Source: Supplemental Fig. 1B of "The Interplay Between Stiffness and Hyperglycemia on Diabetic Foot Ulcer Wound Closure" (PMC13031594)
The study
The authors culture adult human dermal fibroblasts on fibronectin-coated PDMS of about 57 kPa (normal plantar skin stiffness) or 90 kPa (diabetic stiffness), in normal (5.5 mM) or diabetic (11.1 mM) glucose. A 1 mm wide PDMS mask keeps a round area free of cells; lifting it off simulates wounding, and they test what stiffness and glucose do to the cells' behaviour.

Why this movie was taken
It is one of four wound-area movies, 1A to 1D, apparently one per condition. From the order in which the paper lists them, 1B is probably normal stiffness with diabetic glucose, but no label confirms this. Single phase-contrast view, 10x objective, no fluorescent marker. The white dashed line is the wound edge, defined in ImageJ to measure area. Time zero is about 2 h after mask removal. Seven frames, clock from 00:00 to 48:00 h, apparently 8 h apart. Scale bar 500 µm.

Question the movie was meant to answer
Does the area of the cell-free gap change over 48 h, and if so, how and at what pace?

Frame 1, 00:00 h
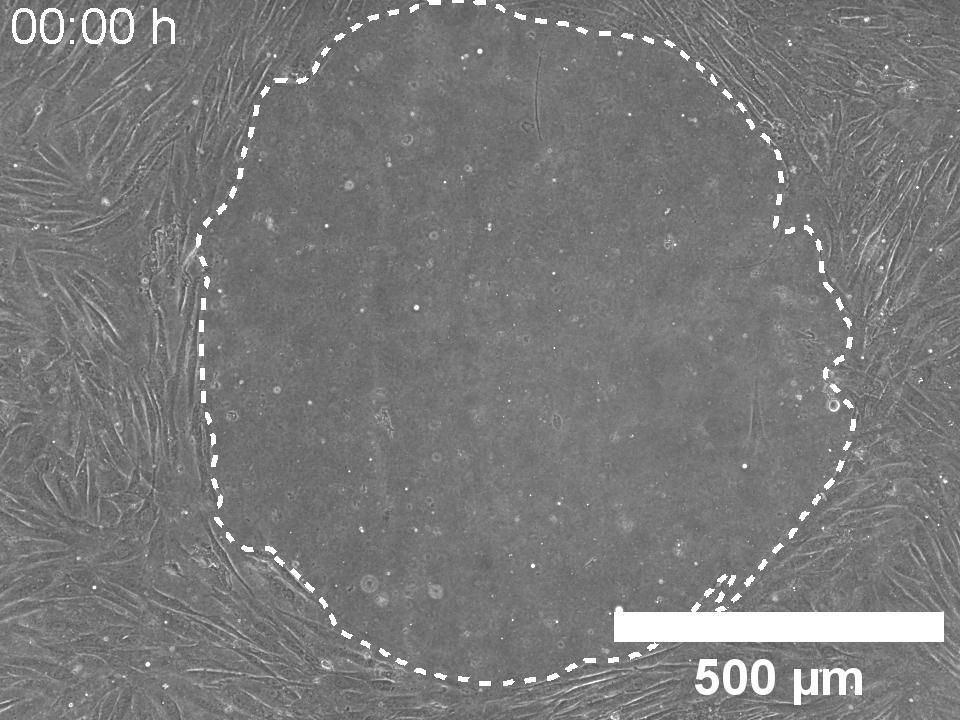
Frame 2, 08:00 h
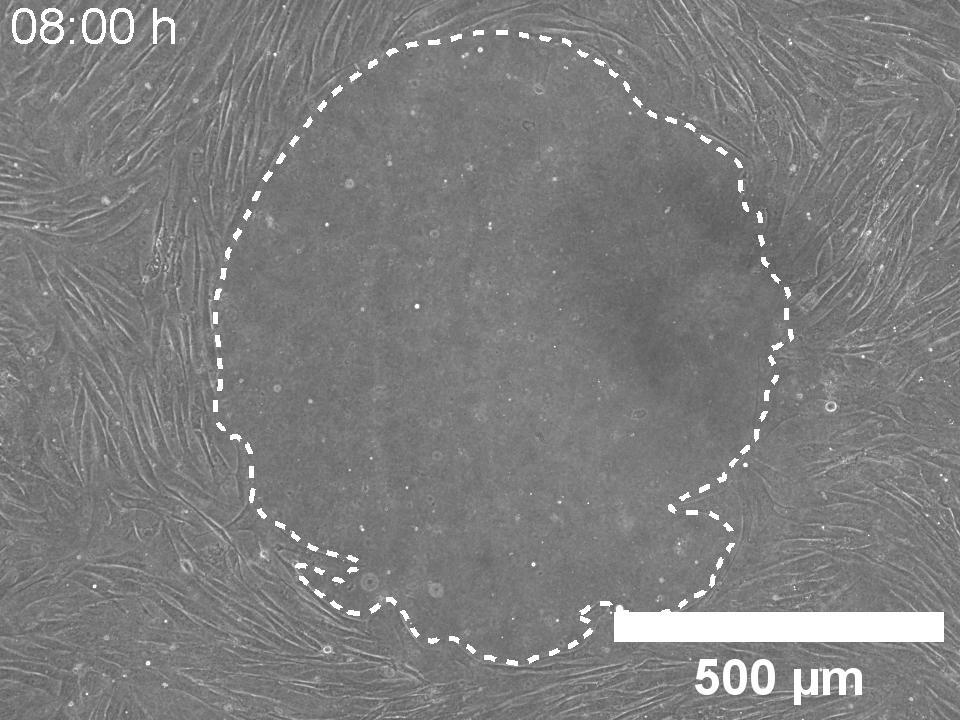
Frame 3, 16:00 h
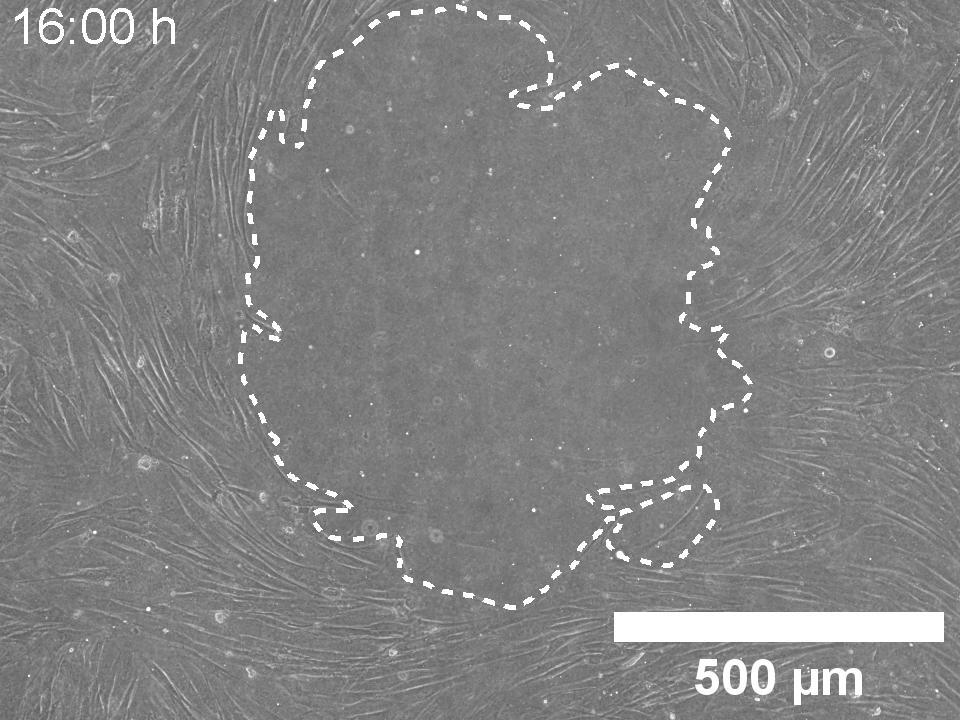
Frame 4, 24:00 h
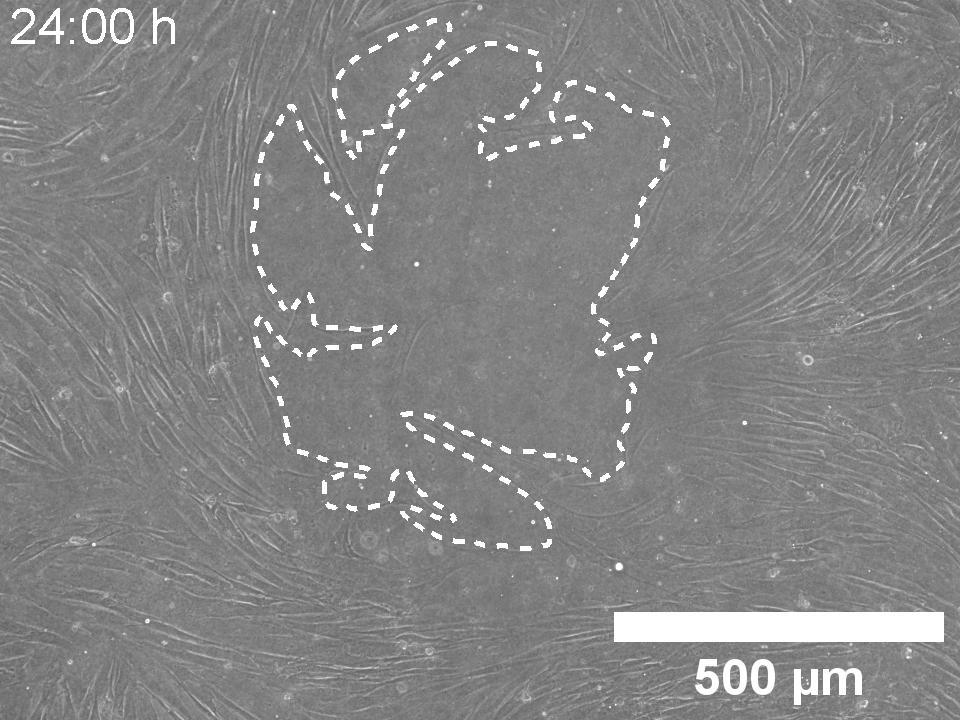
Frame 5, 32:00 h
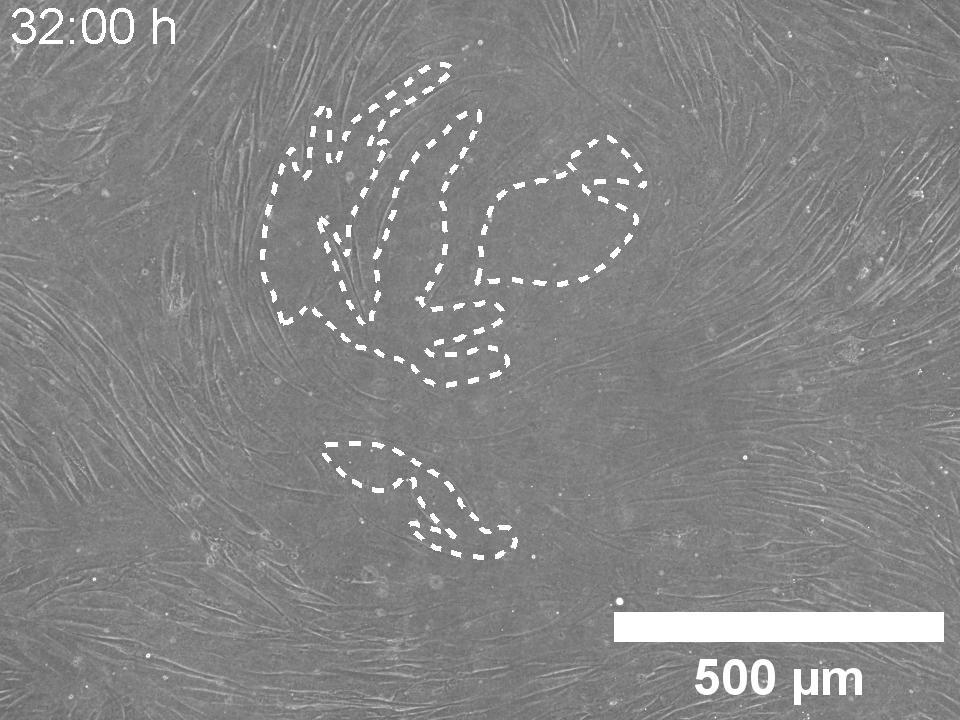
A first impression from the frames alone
Loose order at the edge may predict which cells leave first. Seen: where fibroblasts are less parallel to the margin at 00:00 h, the edge advances about 80-150 µm by 08:00 h, against about 15-30 µm on the edge-parallel flank; my notes give a rank correlation near 0.8. The fast cells turn inward as they advance, so a radial order was not there first. Inference: a band of edge-parallel neighbours, probably aligned by the mask wall, may hold cells laterally or guide them along the edge. If so, mask-induced alignment would be a hidden variable when stiffness and glucose conditions are compared. Local density is a competing explanation, and in one wound neighbouring sectors are not independent. The relation does not hold in later intervals.

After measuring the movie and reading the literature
Edge-parallel fibroblasts weakly linked to slower filling
In this wound the side where skin fibroblasts already lay along the edge moved in least during the first eight hours, but the link rests on one fast flank, agrees clearly in only one of three other wounds, and is not distinguishable from chance.

Two things come first. Local cell density, the obvious competitor, could not be measured. And in the other wounds the proposed relation mostly failed: starting order is clearly negatively related to first advance in 2 of 4 wounds.

Fibroblasts are long cells that crawl mostly along their long axis, so a layer grown against a round mask may start with a collar of cells lying along the edge. The reader proposed that this collar decides where the gap begins to fill.

The contrast is visible here. On the left flank cells lie along the margin at 0 h and the edge advances about 23 µm in 8 h; at the lower right they do so less and it advances 105-135 µm. With eight broad sectors the reader's figure is reproduced, -0.61 to -0.93. But the sectors are not independent. With 24 the correlation is -0.44, a circular-shift test gives p 0.10-0.25, and dropping the fast flank leaves -0.14. The method is not blind: planted relations of -0.8 to -0.9 came back as -0.6 to -0.8, and bare substrate gave no order.

Of three further wounds 1D agrees, 1A has no consistent sign, and 1C is mostly the other way, with a fast flank that began fairly edge-parallel. Joint tests give p 0.085-0.106, and 0.18-0.28 without 1B.

The reader said the relation does not hold later. At 8-16 h, the interval I tested, that is right for 1B: the field jumps 54 px between frames 2 and 3, and after correction the correlation is about -0.07. My uncorrected values suggested otherwise and are withdrawn.

What repeats, in 4 of 4 wounds, is the consequence: by 8 h the layer is least edge-parallel where the edge advanced most (-0.51 to -0.84). Cells do turn inward as they go.

Sectors starting farther from the centre advance more in all four wounds, and I did not separate that from order. The two high-glucose wounds have more edge-parallel rims and slower starts, but with one wound per condition this settles nothing. That the mask aligned the cells, or that alignment holds them back, is inference.

The passages read do not report starting orientation, and Fig. 4 shows only actin within cells after 48 h. Circumferential fibroblast alignment at round boundaries is known, and orientation across a barrier-made gap goes with farther migration. Verdict: a real contrast in one wound, an unproved predictor, and a new instance of a known kind.

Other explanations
1) Chance with few independent sectors: 1B is in effect one fast and one slow flank; dropping the fast one leaves -0.14. About 0.4 as the whole story.
2) Local density or cell supply: not testable. A texture-coverage proxy did not remove 1B's relation (partial -0.53 to -0.71), but with 12 sectors and the wider band that proxy itself tracked advance at +0.83, and texture is a poor density measure. About 0.3 as contributor.
3) Wound geometry and hand-drawn outline: sectors starting farther from the centroid advance more in 4 of 4 wounds (rho 0.22-0.71, uncorrected for the small 0-8 h drift). I did not control the orientation relation for this. About 0.4 as contributor.
4) Movement makes the order: fits the 8 h order in 4 of 4 wounds; it cannot explain 0 h order except through about 2 h of movement before time zero. Partly geometric, since the 8 h band is newly occupied.
5) Residue: droplets at the lower edge of 1D, where the gap fills early, may produce part of 1D's agreement. Inference.
6) Glucose: the two high-glucose wounds have more edge-parallel rims and slower first advance (P 0.41 and 0.49; 62 and 46 µm) than the two normal-glucose wounds (0.20 and 0.21; 85 and 95 µm). One wound per condition and unequal image quality, so glucose, alignment and contrast cannot be separated.

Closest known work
Nearest, PMC7481772 (opened, passages read): in a fibroblast gap made with a solid barrier, vibration orthogonal to the gap orients nuclei orthogonally and increases migration distance, while parallel vibration reduces it; the authors say cells then have no space in the intended direction. Same: orientation relative to the gap goes with advance. Differs: orientation imposed by vibration, not natural local order.
PMC8478414 (opened, passages read): 3T3 and early rat embryonic fibroblasts align circumferentially at the edge of circular patterns, consistent with previous reports it cites; in rings, actin is tangential at the inner boundary. Differs: confined, no gap closure.
PMC2995739 (opened, passages read): ligament fibroblasts migrate parallel to grooves but not faster than on smooth surfaces. Differs: no wound edge.
PMC10372565 (opened, passages read): fibroblasts tend to move along their long axis; ridge-patterned monolayers.
PMC4962098 (opened, passages read): breast epithelial cells migrate 87% faster along nanogrooves.
PMC3918762: tried, not in the open collection.
Left as new: only the sector-by-sector link between natural starting order and first advance, which 2 of 4 wounds show.

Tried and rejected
My first version said the relation persists at 8-16 h. That was an artefact: I had not corrected the 54 px jump between frames 2 and 3 of 1B and had left out detached pockets of gap. Corrected, 1B is about zero.
Bands, 8/12/24/36 sectors, plain and normalised weights: 1C was never clearly negative over 0-8 h. Order irrespective of direction predicted less in 1B than edge-parallelism (-0.14 to -0.29), so 'loose order' is the less apt wording. Texture energy alone did not predict advance in 1B (0.03-0.06). Pooled within-wound rank correlation only -0.24 over 81 non-independent sectors. 1B could not be matched to nuclear movie 2B. Many settings were tried, so isolated p values below 0.05, including 1A's 0.04 in a check and the 8-sector 8-16 h values (0.045; 0.023 without 1B), should not be leaned on.

